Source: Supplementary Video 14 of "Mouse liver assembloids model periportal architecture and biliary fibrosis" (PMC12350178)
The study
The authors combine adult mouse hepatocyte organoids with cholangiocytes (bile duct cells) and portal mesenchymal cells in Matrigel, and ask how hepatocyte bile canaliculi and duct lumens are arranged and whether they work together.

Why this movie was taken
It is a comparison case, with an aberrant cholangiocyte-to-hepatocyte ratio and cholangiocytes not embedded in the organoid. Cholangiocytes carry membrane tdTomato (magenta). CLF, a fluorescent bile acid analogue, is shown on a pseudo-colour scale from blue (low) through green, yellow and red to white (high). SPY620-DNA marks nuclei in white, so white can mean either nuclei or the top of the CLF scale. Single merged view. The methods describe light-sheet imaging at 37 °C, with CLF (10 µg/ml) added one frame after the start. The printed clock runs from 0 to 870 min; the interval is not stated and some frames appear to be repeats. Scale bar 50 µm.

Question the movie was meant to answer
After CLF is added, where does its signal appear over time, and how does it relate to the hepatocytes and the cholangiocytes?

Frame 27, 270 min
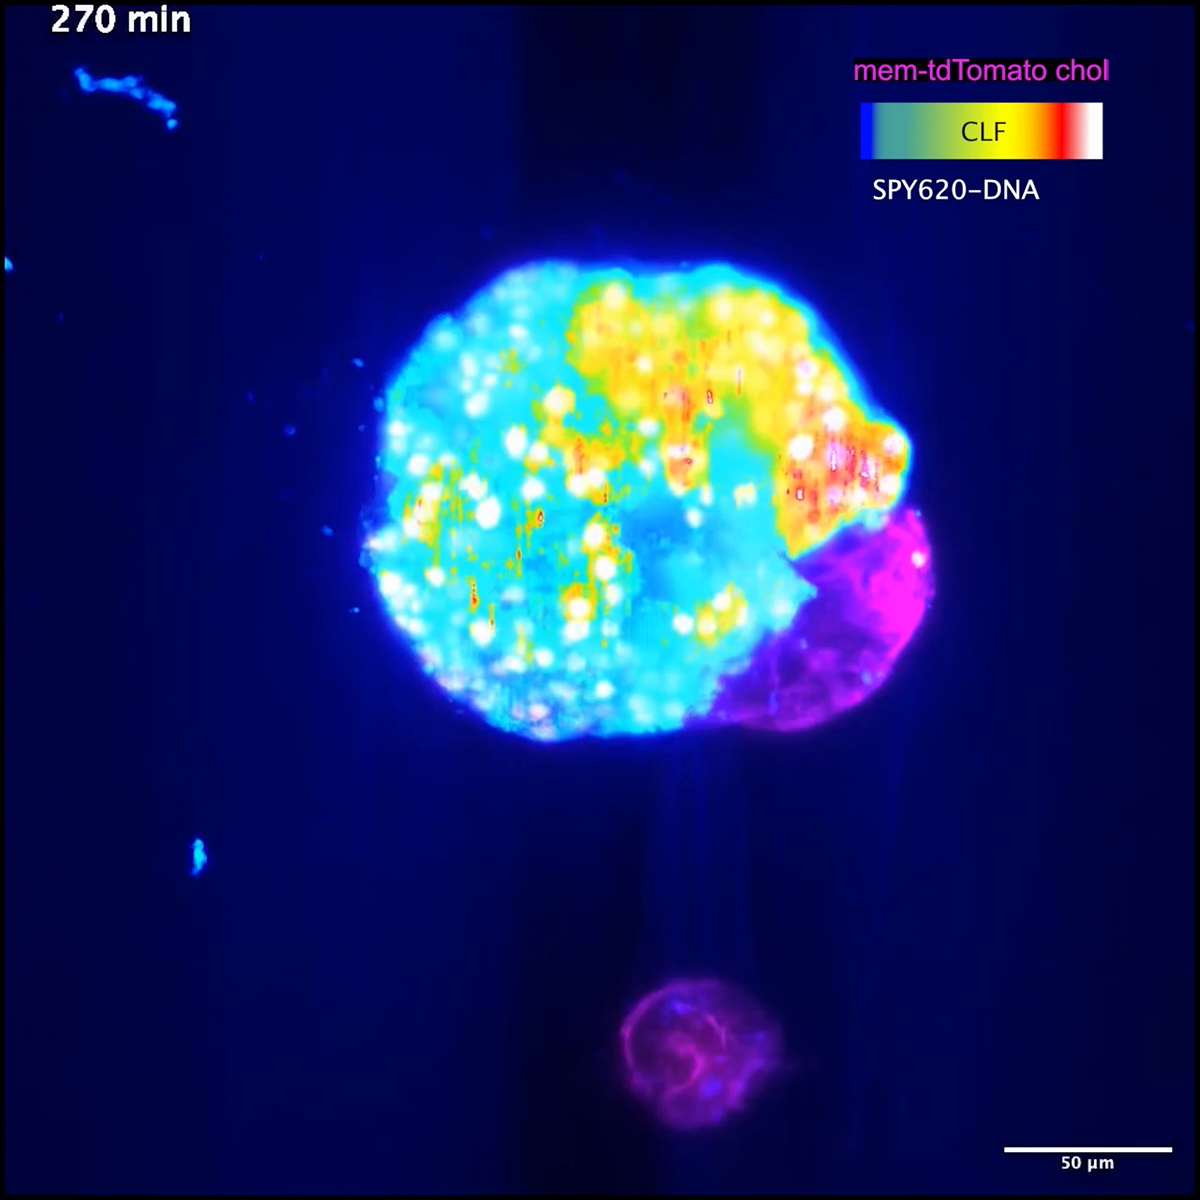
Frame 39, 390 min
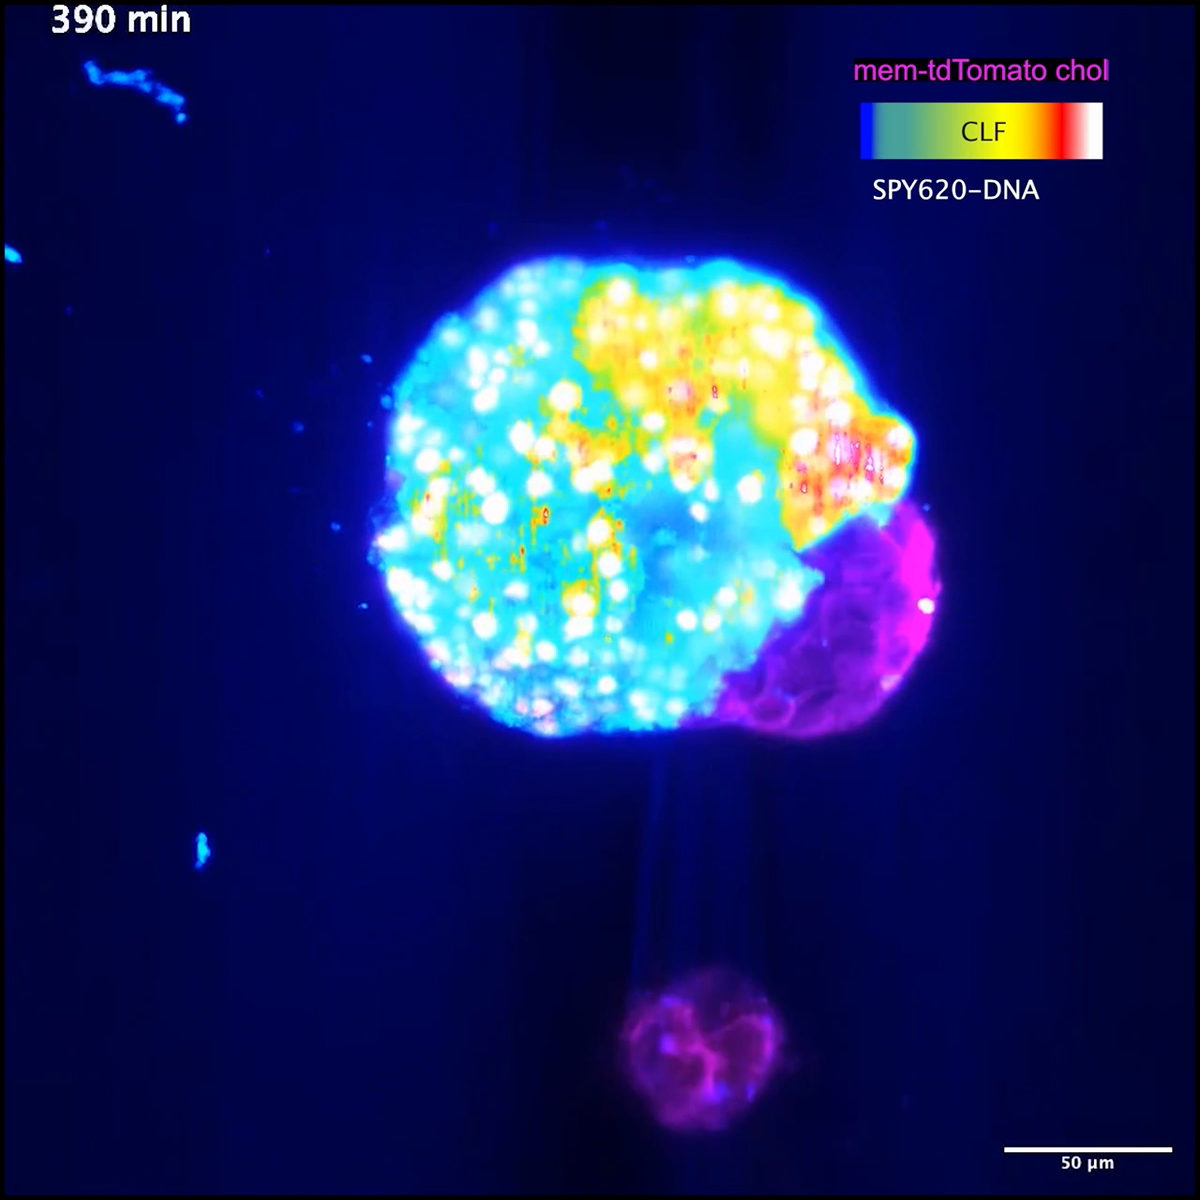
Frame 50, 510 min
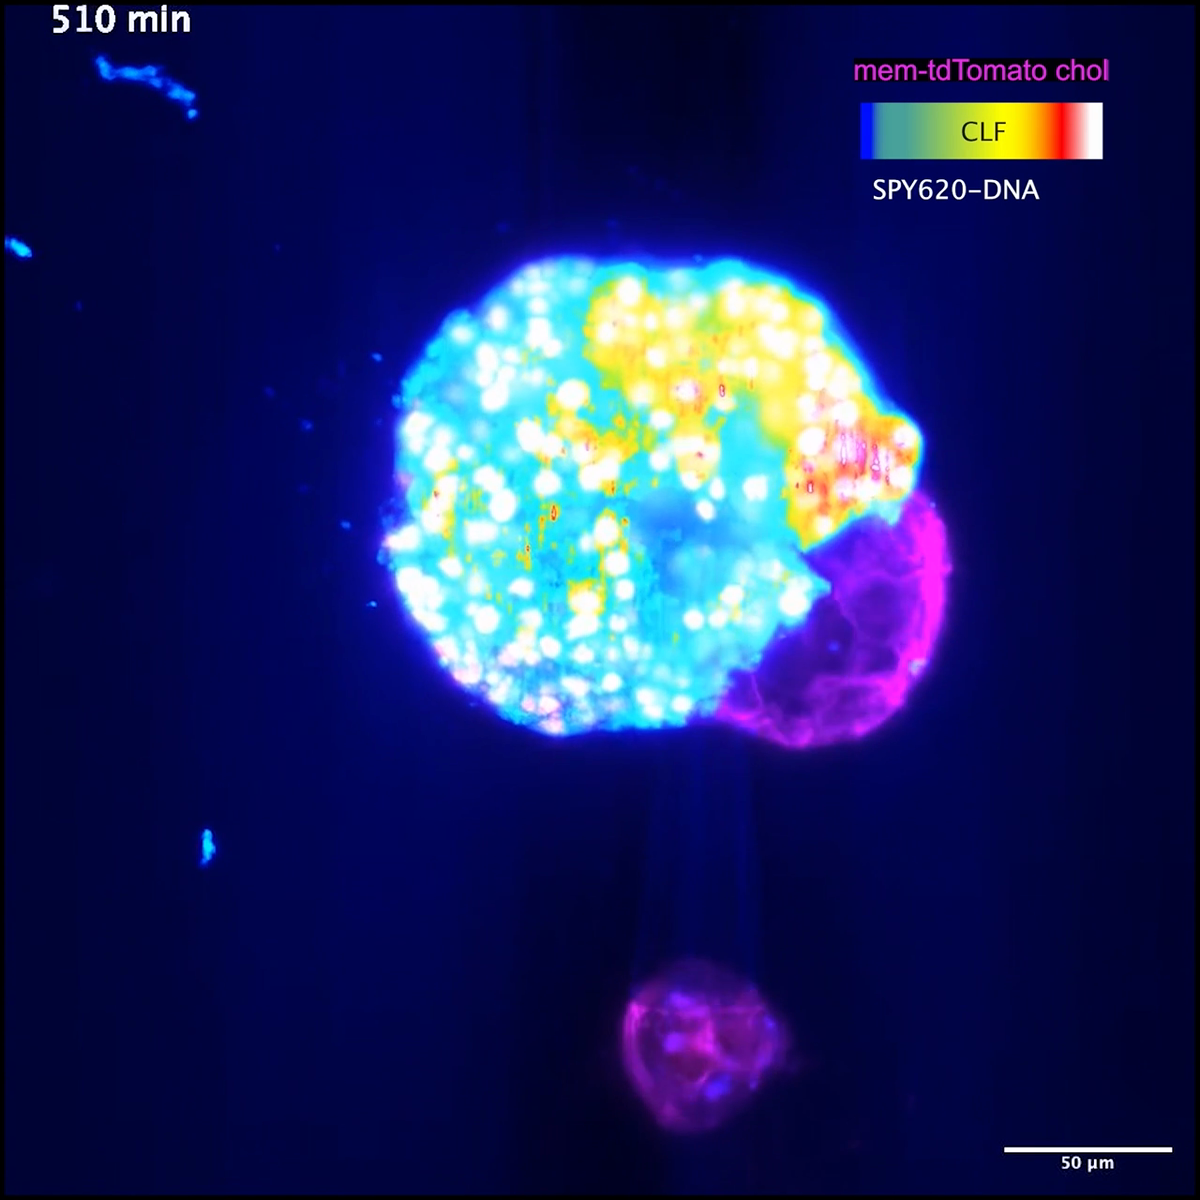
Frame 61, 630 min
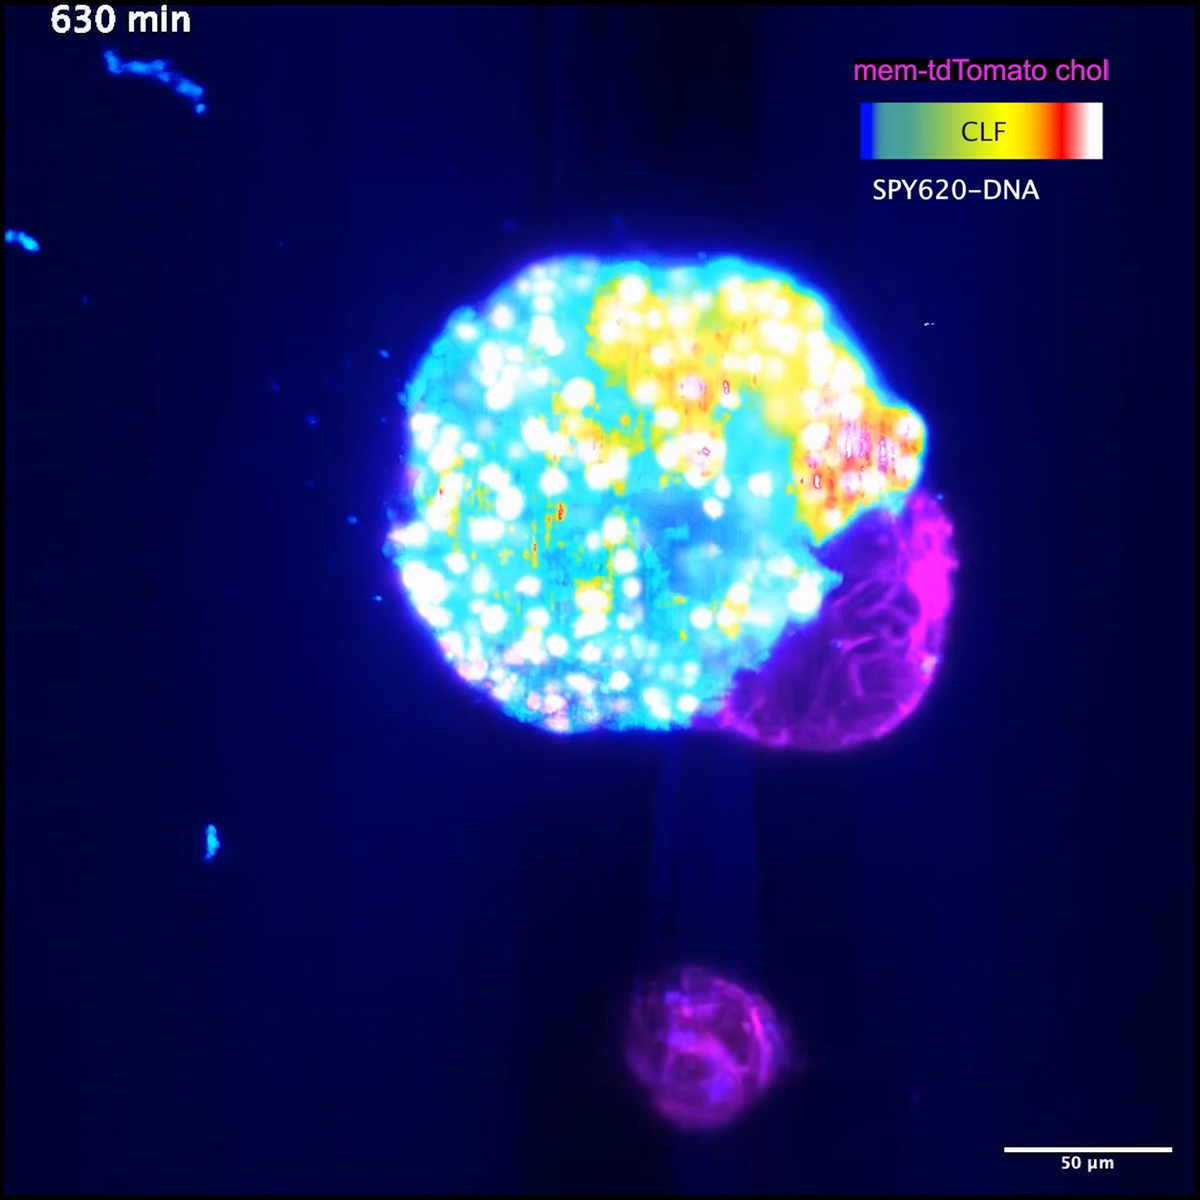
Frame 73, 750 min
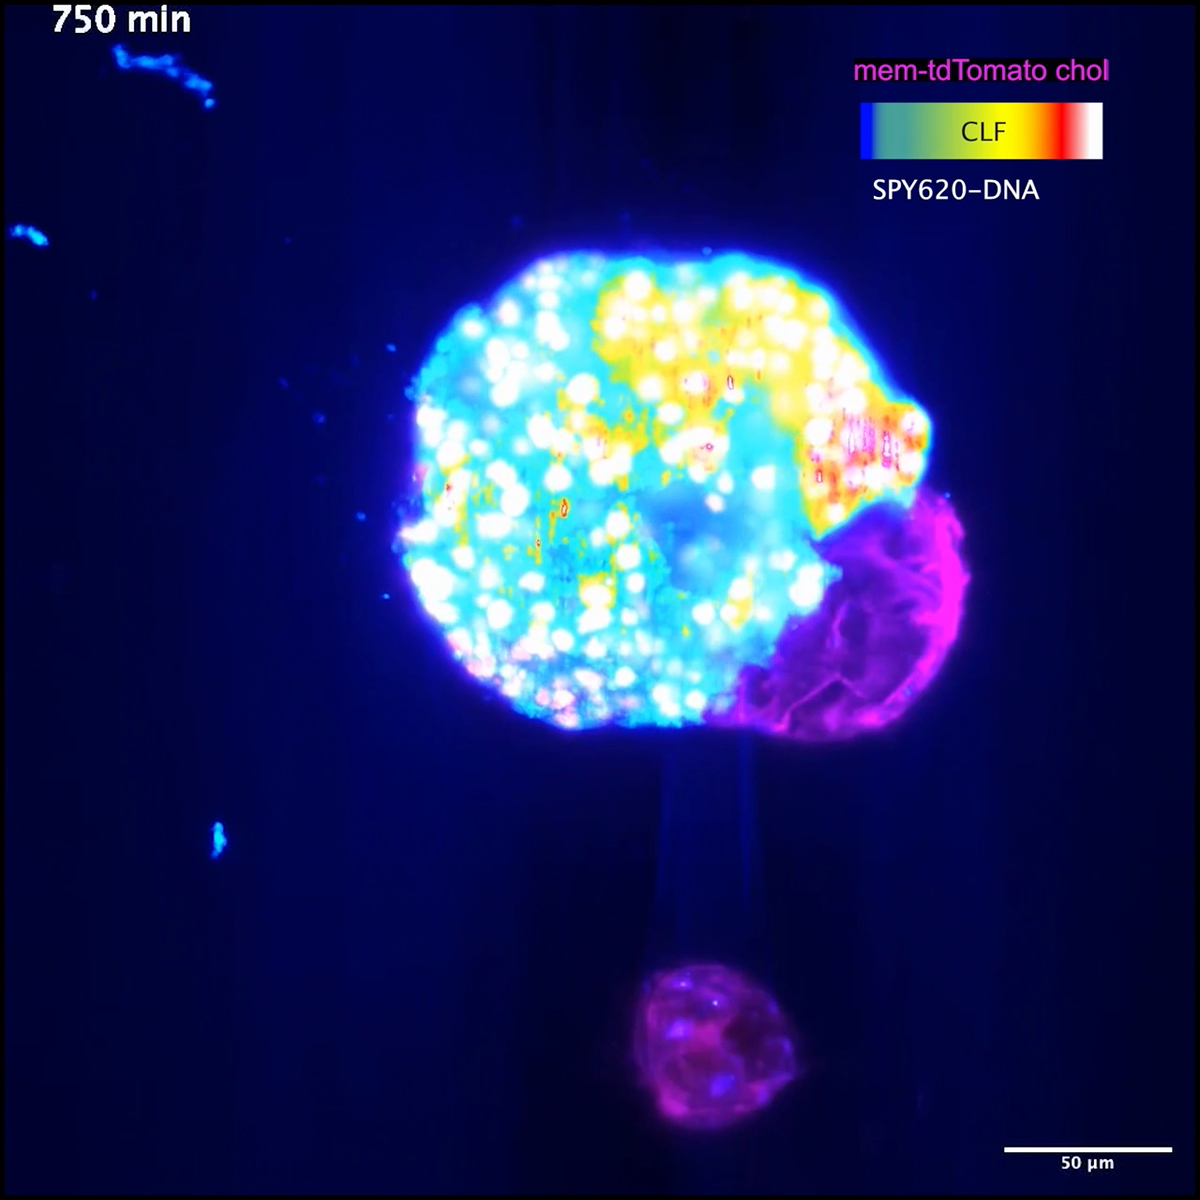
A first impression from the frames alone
One cell-sized hepatocyte site fills with CLF and empties several times, then vanishes. Seen: a CLF patch appears by 195-210 min, shrinks at 225-240, is largest near 270, falls to a trace by 390, returns at about 420-450, fades, returns at 630-690 and is gone by 765 min, each time at the same place. Most other hepatocytes sit on a plateau. Successive maxima seem further apart, but there are too few cycles to call a trend. Established: canaliculi can contract and discharge. Inference: this may be a closed canalicular pocket or small interface lumen that fills slowly and leaks or bursts, a local remnant of the fill-and-empty behaviour reported for integrated assembloids.

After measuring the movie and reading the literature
One liver-organoid spot repeatedly fills with dye, empties
In one malformed mouse liver assembloid, a single cell-sized spot beside the bile duct cells gained and lost a fluorescent bile acid about three times over ten hours, resembling small bile channels seen in the same paper's well-formed assembloids.

Hepatocytes take up the fluorescent bile acid CLF and secrete it into canaliculi. In this comparison movie the cholangiocytes sit as a cap outside the hepatocyte mass, and the authors use it to show that CLF does not reach duct cells. The question is whether one hepatocyte site near the cap repeatedly fills and empties.

It does, at 1 site in 1 organoid, with 3 maxima. After removing duplicate images and registering on neighbouring nuclei, the site goes from nothing at 180 min to about 174 um2 at 270, falls irregularly, is nearly absent at 405, returns by 435-450, drops by half by 465, climbs slowly to a third maximum near 690 and is gone by 780-795. It returns within the same footprint. The 225-240 dip is shallow, the third maximum sits just under the rule I used elsewhere, and a faint displaced signal appears after 840. Of 141 tiles, 7 meet the two-peak rule and 4 of those overlap this site.

Not every control was clean. The whole image dims at 405 min, deepening that trough, and the site's changes correlate moderately with other regions (0.25-0.50). The shared part is small: from 450 to 465 the site lost 55% and the reference arc 2%. Nuclei are too saturated to exclude movement in depth.

What the site is remains untested. The best inference, about 60%, is a canalicular pocket that fills by secretion and discharges intermittently. Support comes from connected assembloids: in Video 12, 10 of 33 bright sites have two or more peaks, and one pocket I inspected lost over half its signal within 7-21 min, twice, and refilled. Video 13 has 5 of 19, with one canaliculus inspected. Hepatocyte-only Video 3 has 0 of 4. Against this, the Video 14 site is diffuse, cell-sized and unmarked, so a hepatocyte loading and clearing its cytoplasm stays a live rival. No puff was found; the surroundings dimmed slightly with the site instead of brightening. Leak, burst and a shared interface lumen are unproven.

The passages of the paper I read describe no cycling. Its stills of this movie skip from 180 to 900 min, and the Video 12 stills stop at 42 min. Canalicular discharge is well known in cultured hepatocytes: every 20-30 min in HepaRG, and as swelling and collapse in mouse hepatocytes. What is left as new is one slow, irregular case in the structure chosen as non-functional: a new case of a known behaviour, of modest interest.

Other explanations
1) A hepatocyte, perhaps binucleate, whose cytoplasm loads and loses CLF: about 20%. For: cell-sized, diffuse, wraps two nuclei; other yellow regions look cytoplasmic. Against: repeated fast falls and refills, while neighbouring tissue holds steady. Not excluded without a marker.

2) Movement in depth, turning or focus: about 13%. For: Video 14's legend does not say it is a projection; slow drift of about 36 px overall; the patch changes shape; the nuclei are too saturated to be a strong focus control and dip slightly when the site is empty (405, 780-870). Against: the footprint recurs and unsaturated same-column tissue does not change with it. No z data.

3) Light-sheet shading, e.g. from the cholangiocyte cyst below: about 3%. Same-column tissue above and below stays flat while the patch changes several-fold.

4) Display artefacts: about 4%. The global dim image at 405 min affects one trough, and rising white nuclear haze lowers late peaks. Neither explains the 465, 690 or 765-795 changes.

5) CLF handed to a neighbouring canaliculus (a possible outlet, not a separate cause): a small yellow spot about 17 um away is weakly anti-correlated (-0.27 at zero lag, -0.45 when the spot leads by one interval), but a second spot is not (+0.08). Post hoc; not claimed.

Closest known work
Nearest, opened in passages: PMC4867683 (Sci Rep 2016). HepaRG and primary human hepatocyte canaliculi open and close every 20-30 min, expel contents and clear bile acids through ROCK/MLCK. Same: repeated filling and discharge of hepatocyte canaliculi. Differs: 2D culture, phase contrast every minute, regular and fast; here CLF in a 3D assembloid, irregular and hours apart, and 15 min sampling cannot resolve 20-30 min cycles.

PMC4743477 (opened in full): highlight of Reif 2015, repetitive swelling and collapse of canaliculi in cultured mouse hepatocytes for about 30 h after plating. Same kind of cycle; measured by lumen size. Reif 2015 itself not opened.

PMC8185093 (passages opened): hepatobiliary organoids move CLF from canaliculi to biliary tissue between 30 min and 6 h; no cycling in the passages read.

PMC9930133 and PMC10481669 (abstracts only): bulkheads resisting canalicular pressure; lead only.

Left as new: one slow, irregular CLF cycle in a hepatocyte site of an unconnected assembloid. Two final searches were refused for lack of calls, so the literature check is incomplete.

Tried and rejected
Duplicate images removed. Shading and a purely global change rejected with same-column tissue and other yellow regions; a smaller shared component remains (correlations 0.25-0.50). Global dim image at 405 min kept as a caveat. CLF puff around the site or in the cap: not found and the correlation had the wrong sign; the 15 min interval would miss a brief or small puff, and no known puff was available as a positive control. Transfer to a nearby spot: weak, not repeated at a second spot. Lengthening period: two intervals only, not claimed. The third maximum falls just below the two-peak rule's cut-off. That rule was applied to different indices in Video 14 and the other movies, so rates are not comparable; some Video 12 and 13 sites are dim and may reflect moving canaliculi, and Video 13 also has magenta overlap on the canaliculus.

